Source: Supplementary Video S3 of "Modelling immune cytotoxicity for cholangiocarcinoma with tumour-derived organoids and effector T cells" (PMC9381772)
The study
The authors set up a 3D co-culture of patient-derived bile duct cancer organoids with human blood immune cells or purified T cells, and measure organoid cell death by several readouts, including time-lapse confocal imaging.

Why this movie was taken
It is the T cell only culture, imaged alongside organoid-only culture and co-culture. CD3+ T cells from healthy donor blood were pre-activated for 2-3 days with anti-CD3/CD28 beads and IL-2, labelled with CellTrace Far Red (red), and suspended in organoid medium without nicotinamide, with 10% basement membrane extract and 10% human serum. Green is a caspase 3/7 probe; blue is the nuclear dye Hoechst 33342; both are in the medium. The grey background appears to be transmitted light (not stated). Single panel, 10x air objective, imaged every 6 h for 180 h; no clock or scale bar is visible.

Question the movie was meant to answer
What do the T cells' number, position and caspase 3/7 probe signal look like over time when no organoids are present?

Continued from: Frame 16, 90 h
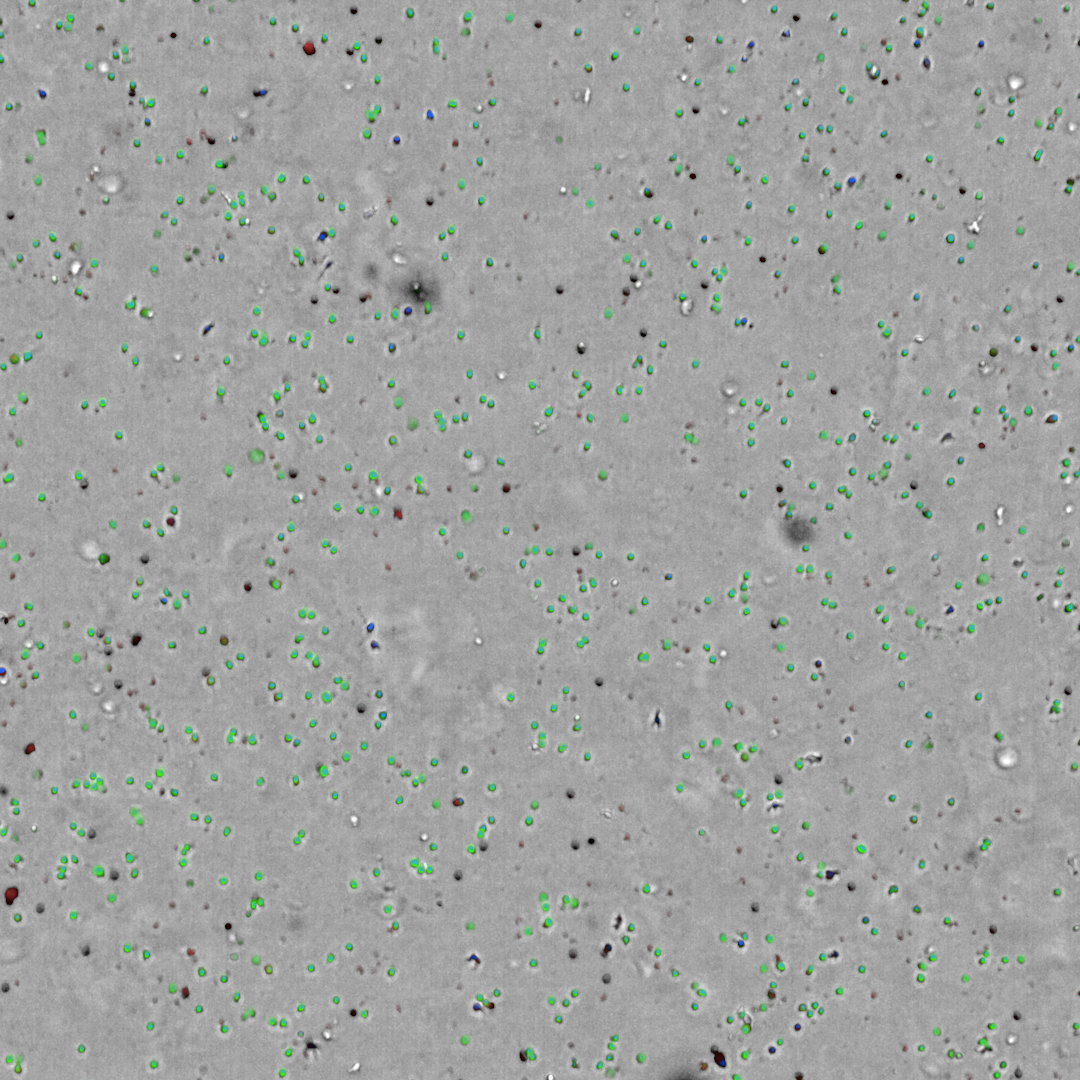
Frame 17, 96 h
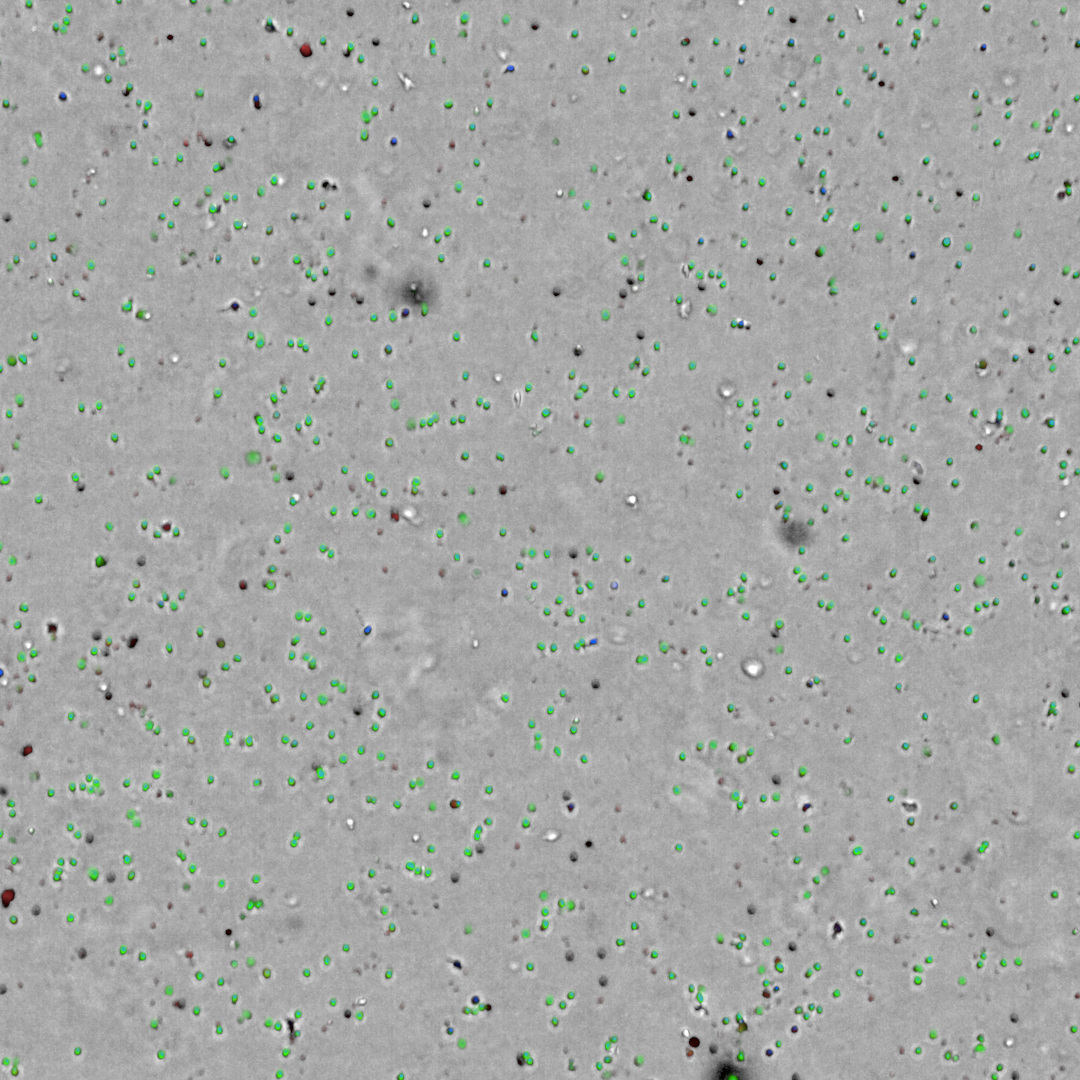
The T cell culture stays at its low-survival plateau, and the main activity comes from the motile minority. Caspase 3/7-positive bodies hardly increase, and only an occasional Hoechst-dominated body gains caspase signal in place. New death is therefore rare, probably because few susceptible cells remain.

Most corpses, nearly nine in ten, keep their arrangement after a slight shared drift, but local groups do not: one compact cluster at 90 h has opened into a short row by 96 h. Elsewhere a CellTrace-positive, caspase-negative cell has moved in among three corpses and changed shape, and one of those corpses has shifted with it. Such coupled movement suggests that living cells push corpses aside.

Most elongated or irregular survivors have again changed place within 6 h, though at least one Hoechst-bright cell has barely moved. Several that lay against corpses at 90 h have gone, while those corpses remain caspase-positive. Those contacts left no sign of engulfment, which weakens the phagocyte idea without excluding it. Large, bright, rounded bodies without label have also come and gone, possibly cells passing above or below focus, so survivors may be undercounted.

The largest CellTrace-bright bodies remain fixed. The large CellTrace-positive, Hoechst-positive cell near the edge has left its site, and a rounder CellTrace-positive body with little evident Hoechst lies nearby, but identity is uncertain.

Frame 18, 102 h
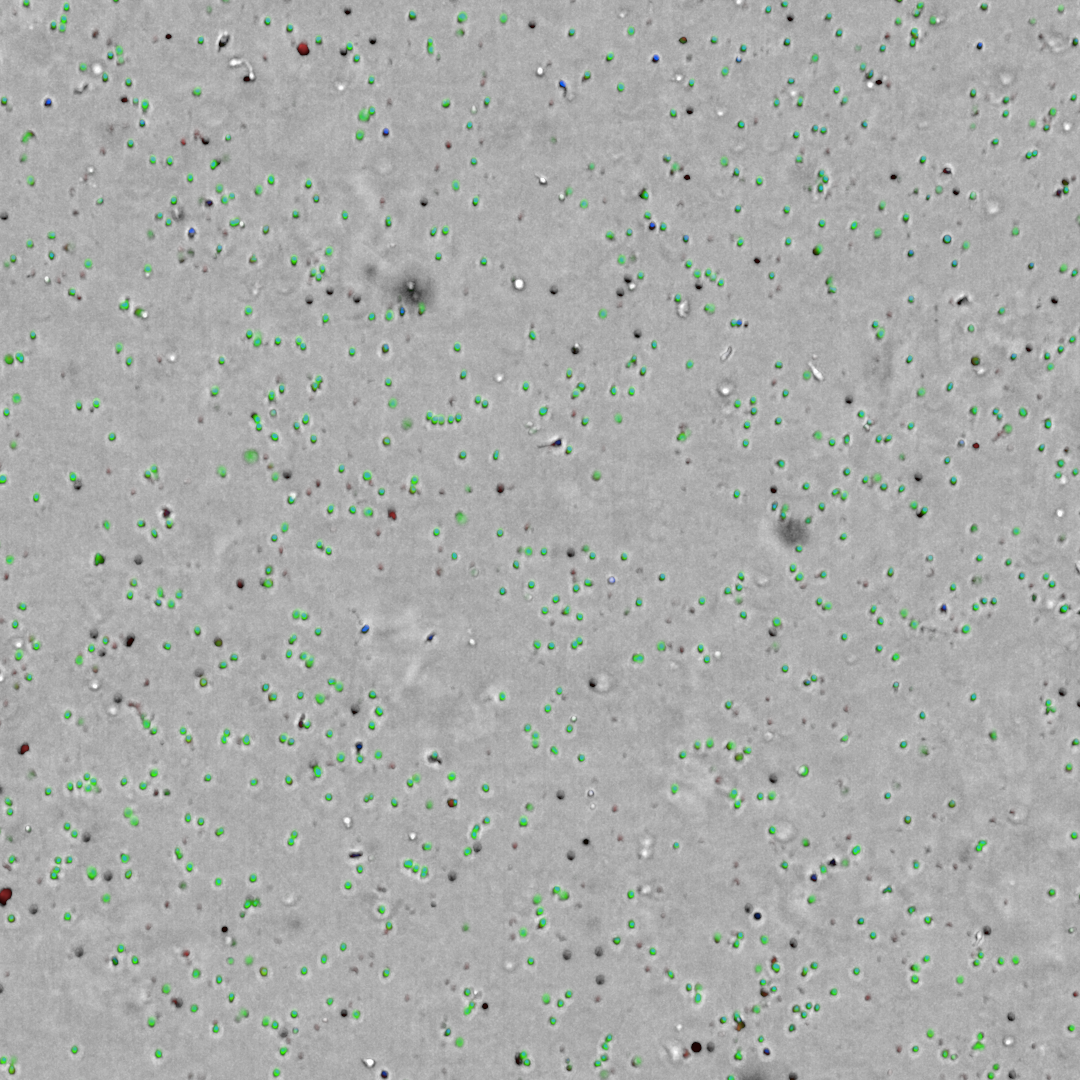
The culture remains a field of corpses with a small motile minority, and those survivors probably still push some of the dead around, though less than before. Caspase 3/7-positive bodies are almost unchanged in number, so new apoptosis is rare, and about nine in ten keep their places over these 6 h.

The survivors are still crawling: several elongated or irregular Hoechst-positive, caspase-negative cells have left their sites, and similar cells appear elsewhere. At least one Hoechst-bright cell, with thin beaded strands beside it, has hardly moved and has probably stopped crawling.

Most corpses keep their arrangement after the shared drift, with local exceptions. Three in a short row have shifted together, closing the gap to the neighbouring pair. Elsewhere, the CellTrace-positive, caspase-negative cell that lay among three corpses has moved to a new position with an altered outline, and the corpse touching it has shifted as well, while the other two stayed. Its changes of place and shape suggest that this cell is itself alive, and its label makes it most simply a surviving T cell, although a phagocyte carrying labelled debris is not excluded. Passing cells probably push or drag the corpses through the soft, dilute matrix; local gel movement is possible. Uptake or clearance is not shown, and the largest CellTrace-bright bodies remain fixed.

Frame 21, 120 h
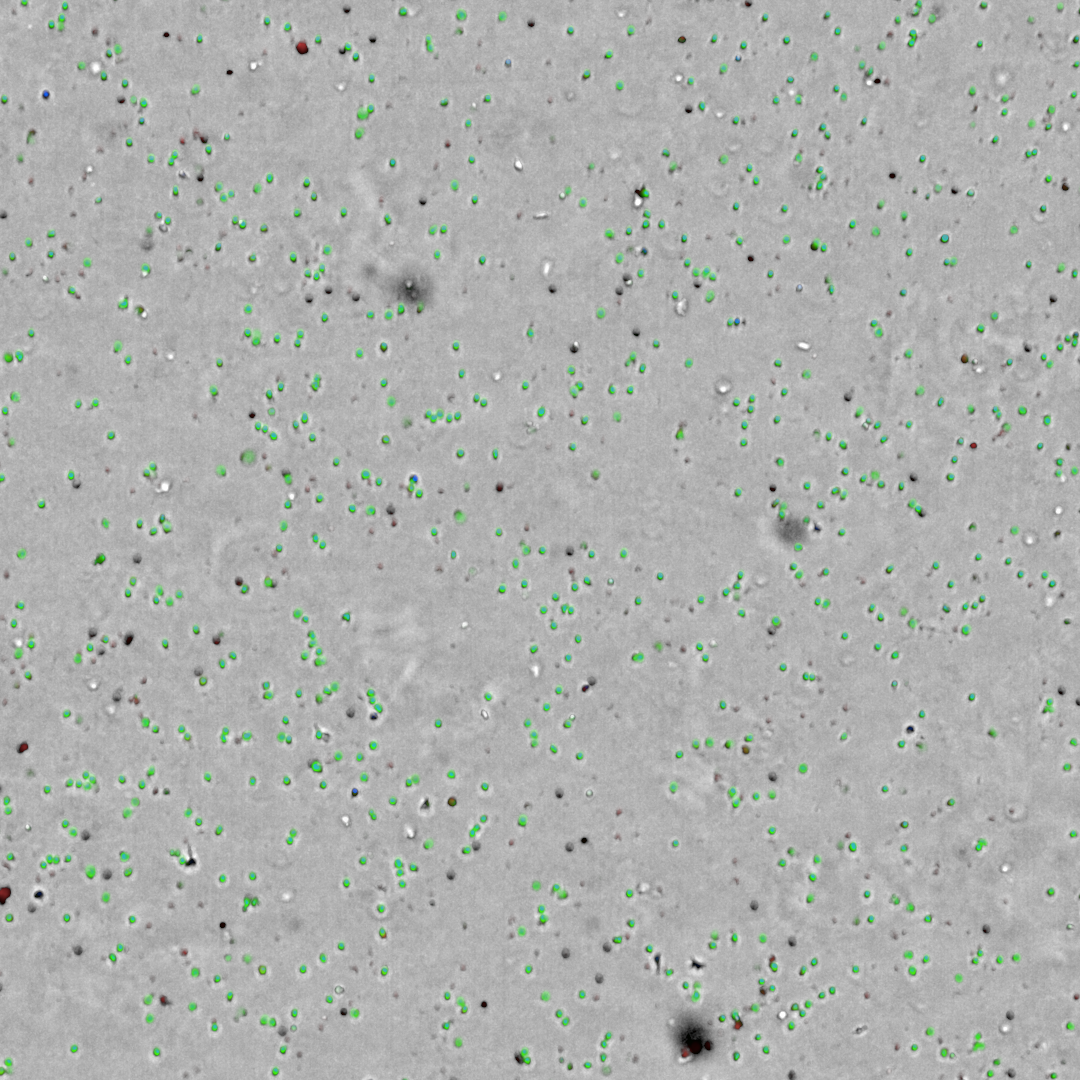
The motile minority still crawls and probably keeps rearranging its dead neighbours, while the death wave stays near its plateau and a few survivors die. Most caspase 3/7-positive corpses, over nine in ten per 6 h, keep their arrangement to 120 h, but two groups repack locally between 114 and 120 h: a row of four folds into a compact group, and a scattered group becomes a chain. Such local shifts fit pushing by passing cells better than whole-gel drift, although contact during the move is not seen.

The CellTrace-positive cell that had moved among three corpses has come to rest by 108 h. At its site CellTrace has gone and a Hoechst-bright body lies there at 114 h, which is caspase-positive at 120 h. This is probably one T cell passing through label loss, nuclear change and caspase signal within about 12 h. The Hoechst-bright cell with beaded strands stayed put until 114 h, and by 120 h a caspase-positive body lies close by, probably the same cell after late conversion.

One fixed CellTrace-positive body gradually looks more caspase-positive. A rounded Hoechst-bright cell stays still from 108 h, so not every caspase-negative cell is crawling. Elongated cells, many with only faint Hoechst, keep changing sites. An out-of-focus dark clump has moved over CellTrace-positive bodies; its identity is unclear, and this is not evidence of T cell clustering or expansion.

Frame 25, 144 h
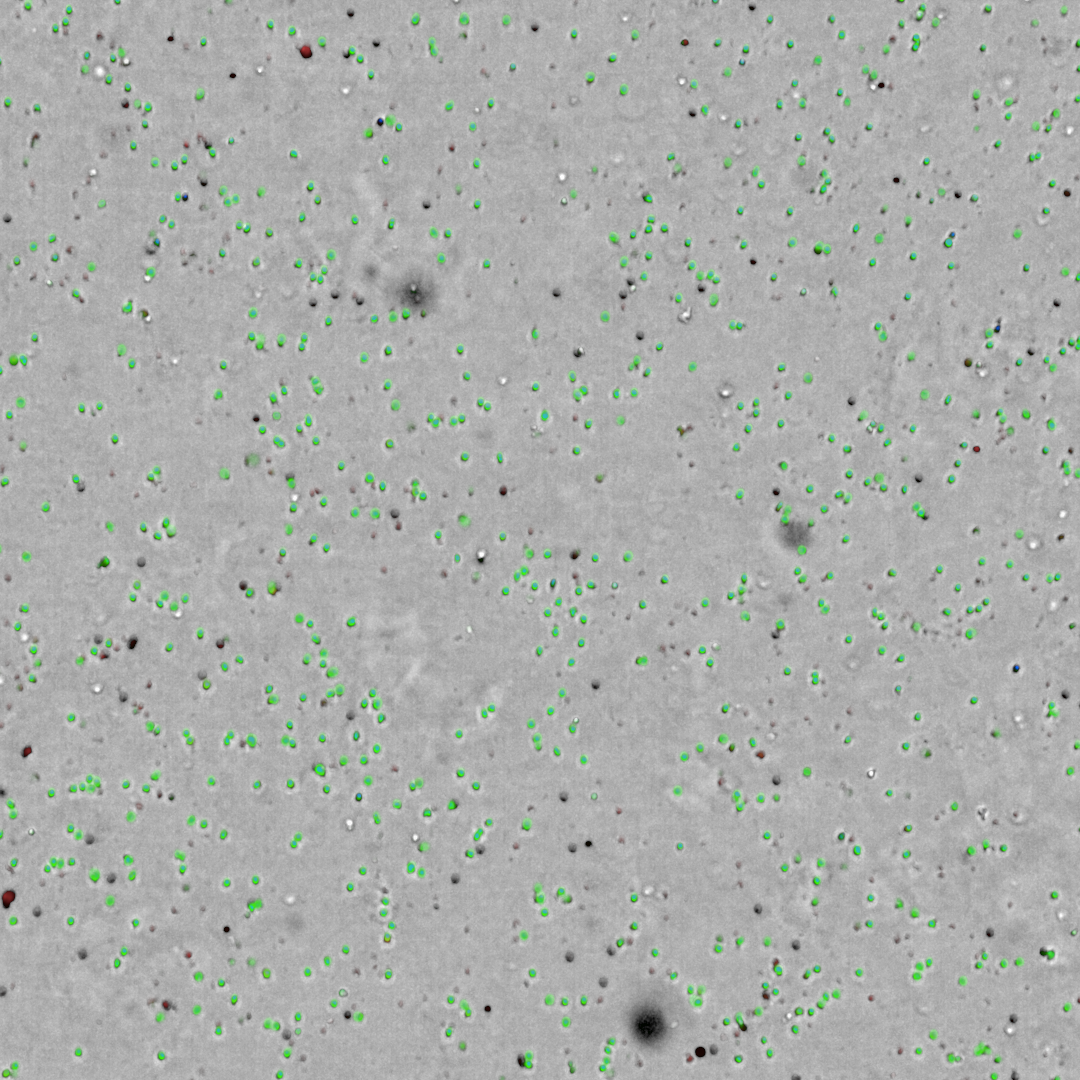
The last living cells are thinning out, and some now join the dead. Next to a fixed CellTrace-positive body, an irregular cell is present at 120 h; a rounded, Hoechst-bright body lies there at 126 h, shows weak caspase 3/7 signal at 132 h and clear signal by 138 h, although 6 h gaps leave its identity probable. The CellTrace-positive body also gained caspase signal between 132 and 138 h, and a nearby rounded Hoechst-bright body converted in place. Lack of survival cytokine probably explains such late deaths.

Crawling continues, with Hoechst-positive, caspase-negative cells at new sites, but conspicuous elongated or branched cells are fewer by 144 h. Between 120 and 126 h, a loose group of corpses lined up in a column, then held still. Another CellTrace-positive body shifted while an irregular cell lay against it at 126 h, and by 144 h a Hoechst-bright cell sits inside a small corpse group whose members have moved apart, both of which strengthen the pushing idea. Corpse movement falls together with the crawlers: from 126 h only about 4% of corpses shift in each 6 h step.

The out-of-focus clump wanders without growing, so it is probably loose debris. Expansion and T cell clustering remain absent.

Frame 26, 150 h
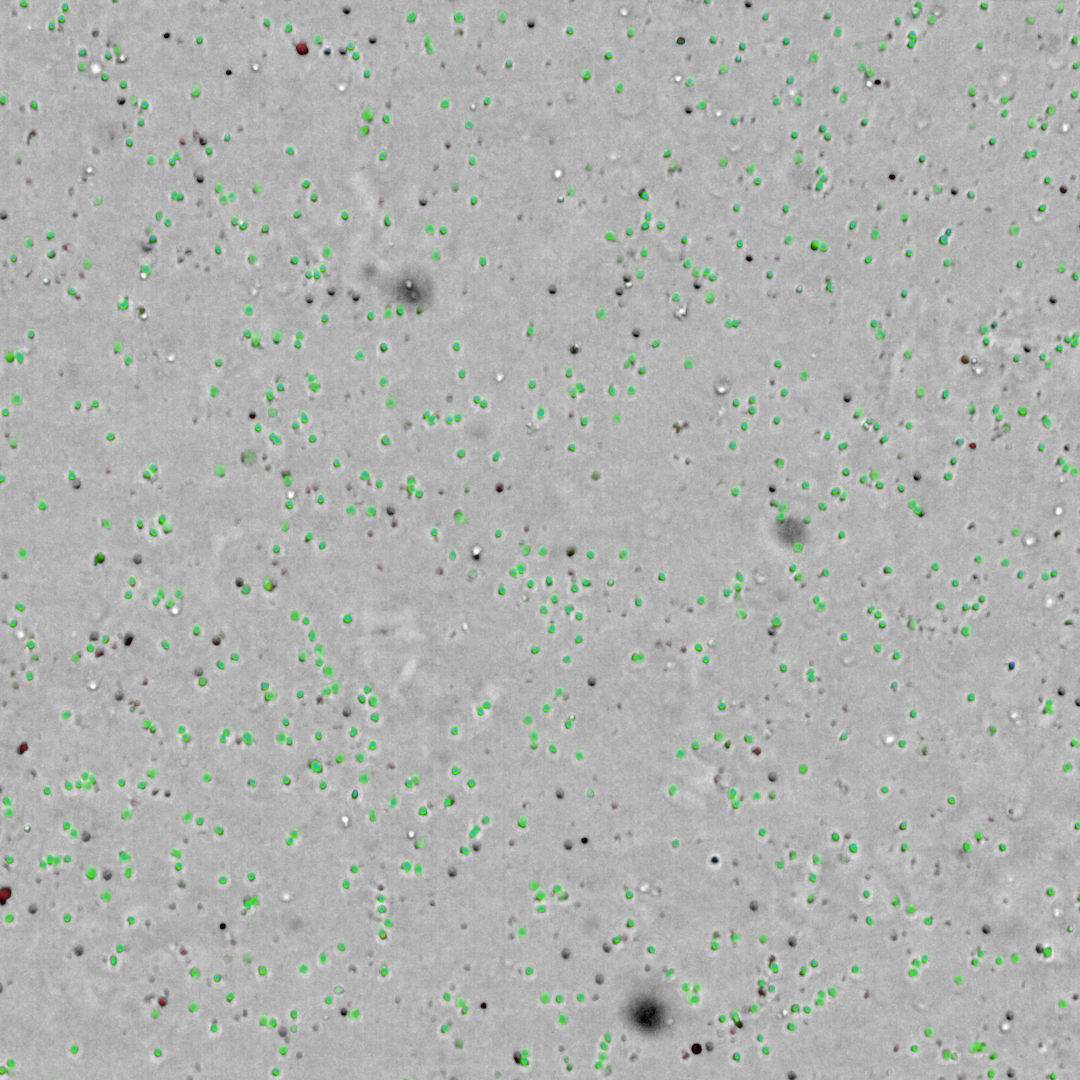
The culture is almost entirely a stable record of earlier apoptosis, with a few survivors that still move or, probably, die. Apart from a small shared drift, nearly all caspase 3/7-positive corpses keep their neighbours and signal from 144 to 150 h, so there is no new death wave and no broad clearance.

A rounded Hoechst-bright, caspase-negative cell now sits where there was nothing at 144 h, and another appears near a fixed CellTrace-positive body. They probably crawled in, though settling into focus is possible. One earlier Hoechst-bright cell has left its site within a small group of corpses, and those corpses are now differently spaced, which again fits local pushing. Elsewhere a Hoechst-dominated body now reads as caspase-positive, probably a late conversion.

Conspicuous irregular cells remain scarce, consistent with survivors running down without survival cytokine, although rounded cells could be resting. The largest CellTrace-positive bodies stay fixed, and neither expansion nor T cell clustering appears.

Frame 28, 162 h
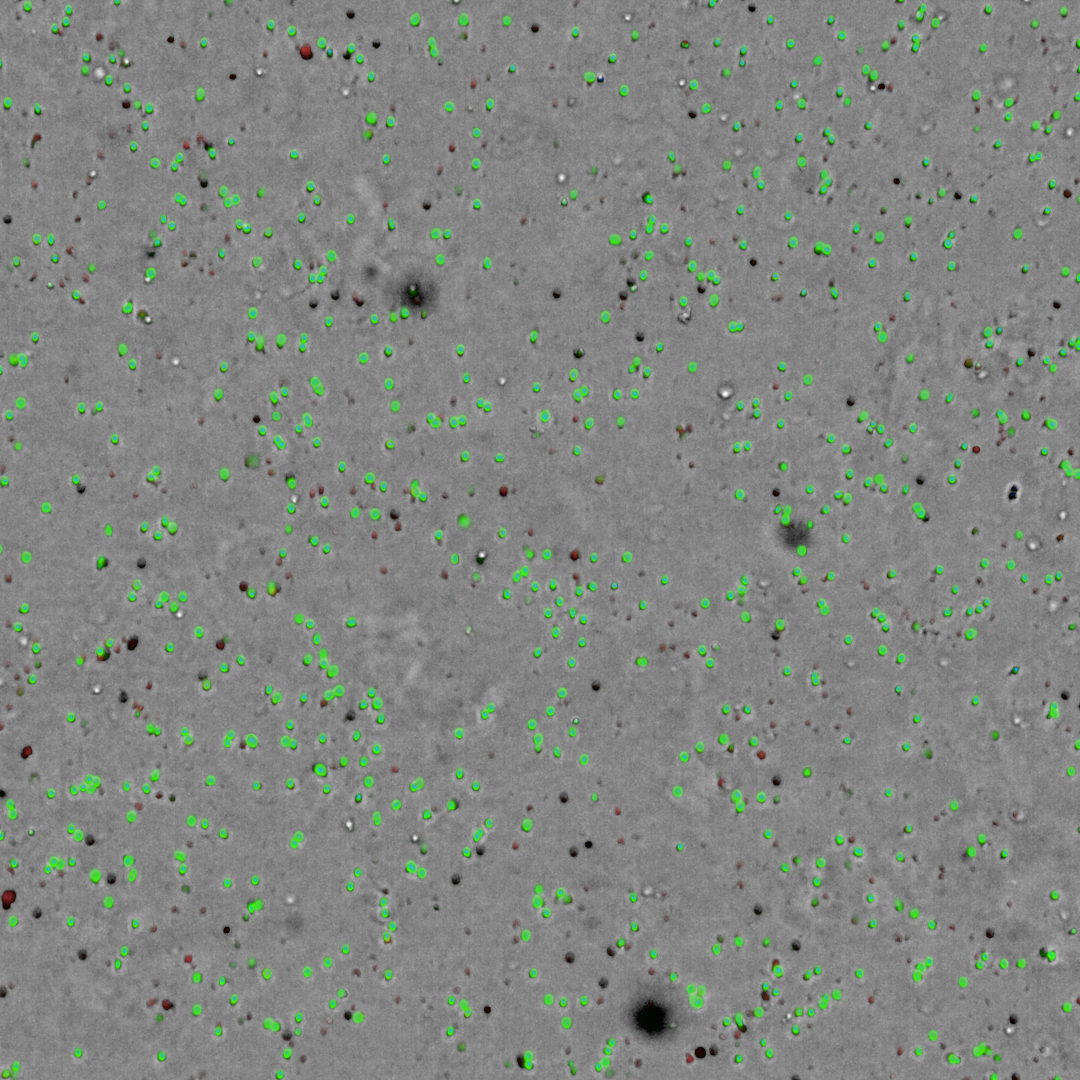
The T cell culture stays a stable field of corpses, and the apparent surge in caspase 3/7 signal by 162 h is not a new death wave. Nearly every caspase-positive body keeps its 150 h neighbours apart from the shared drift, yet all of them look larger and brighter at once, and many small bodies show faint CellTrace. Because the transmitted light dims in the same step, this is most likely an imaging or display change; dead cells would not regain CellTrace, so residual label has probably just become visible.

The few survivors still turn over. The isolated Hoechst-bright, caspase-negative cell seen at 150 h has left by 156 h. An irregular cell visible at 156 h is gone by 162 h, and a dark, bright-rimmed, caspase-negative one lies nearby, perhaps the same cell after crawling. A few Hoechst-dominated bodies now read caspase-positive in place, but the brightness step makes late conversion less certain. The largest CellTrace-positive bodies stay fixed, without expansion or T cell clustering.

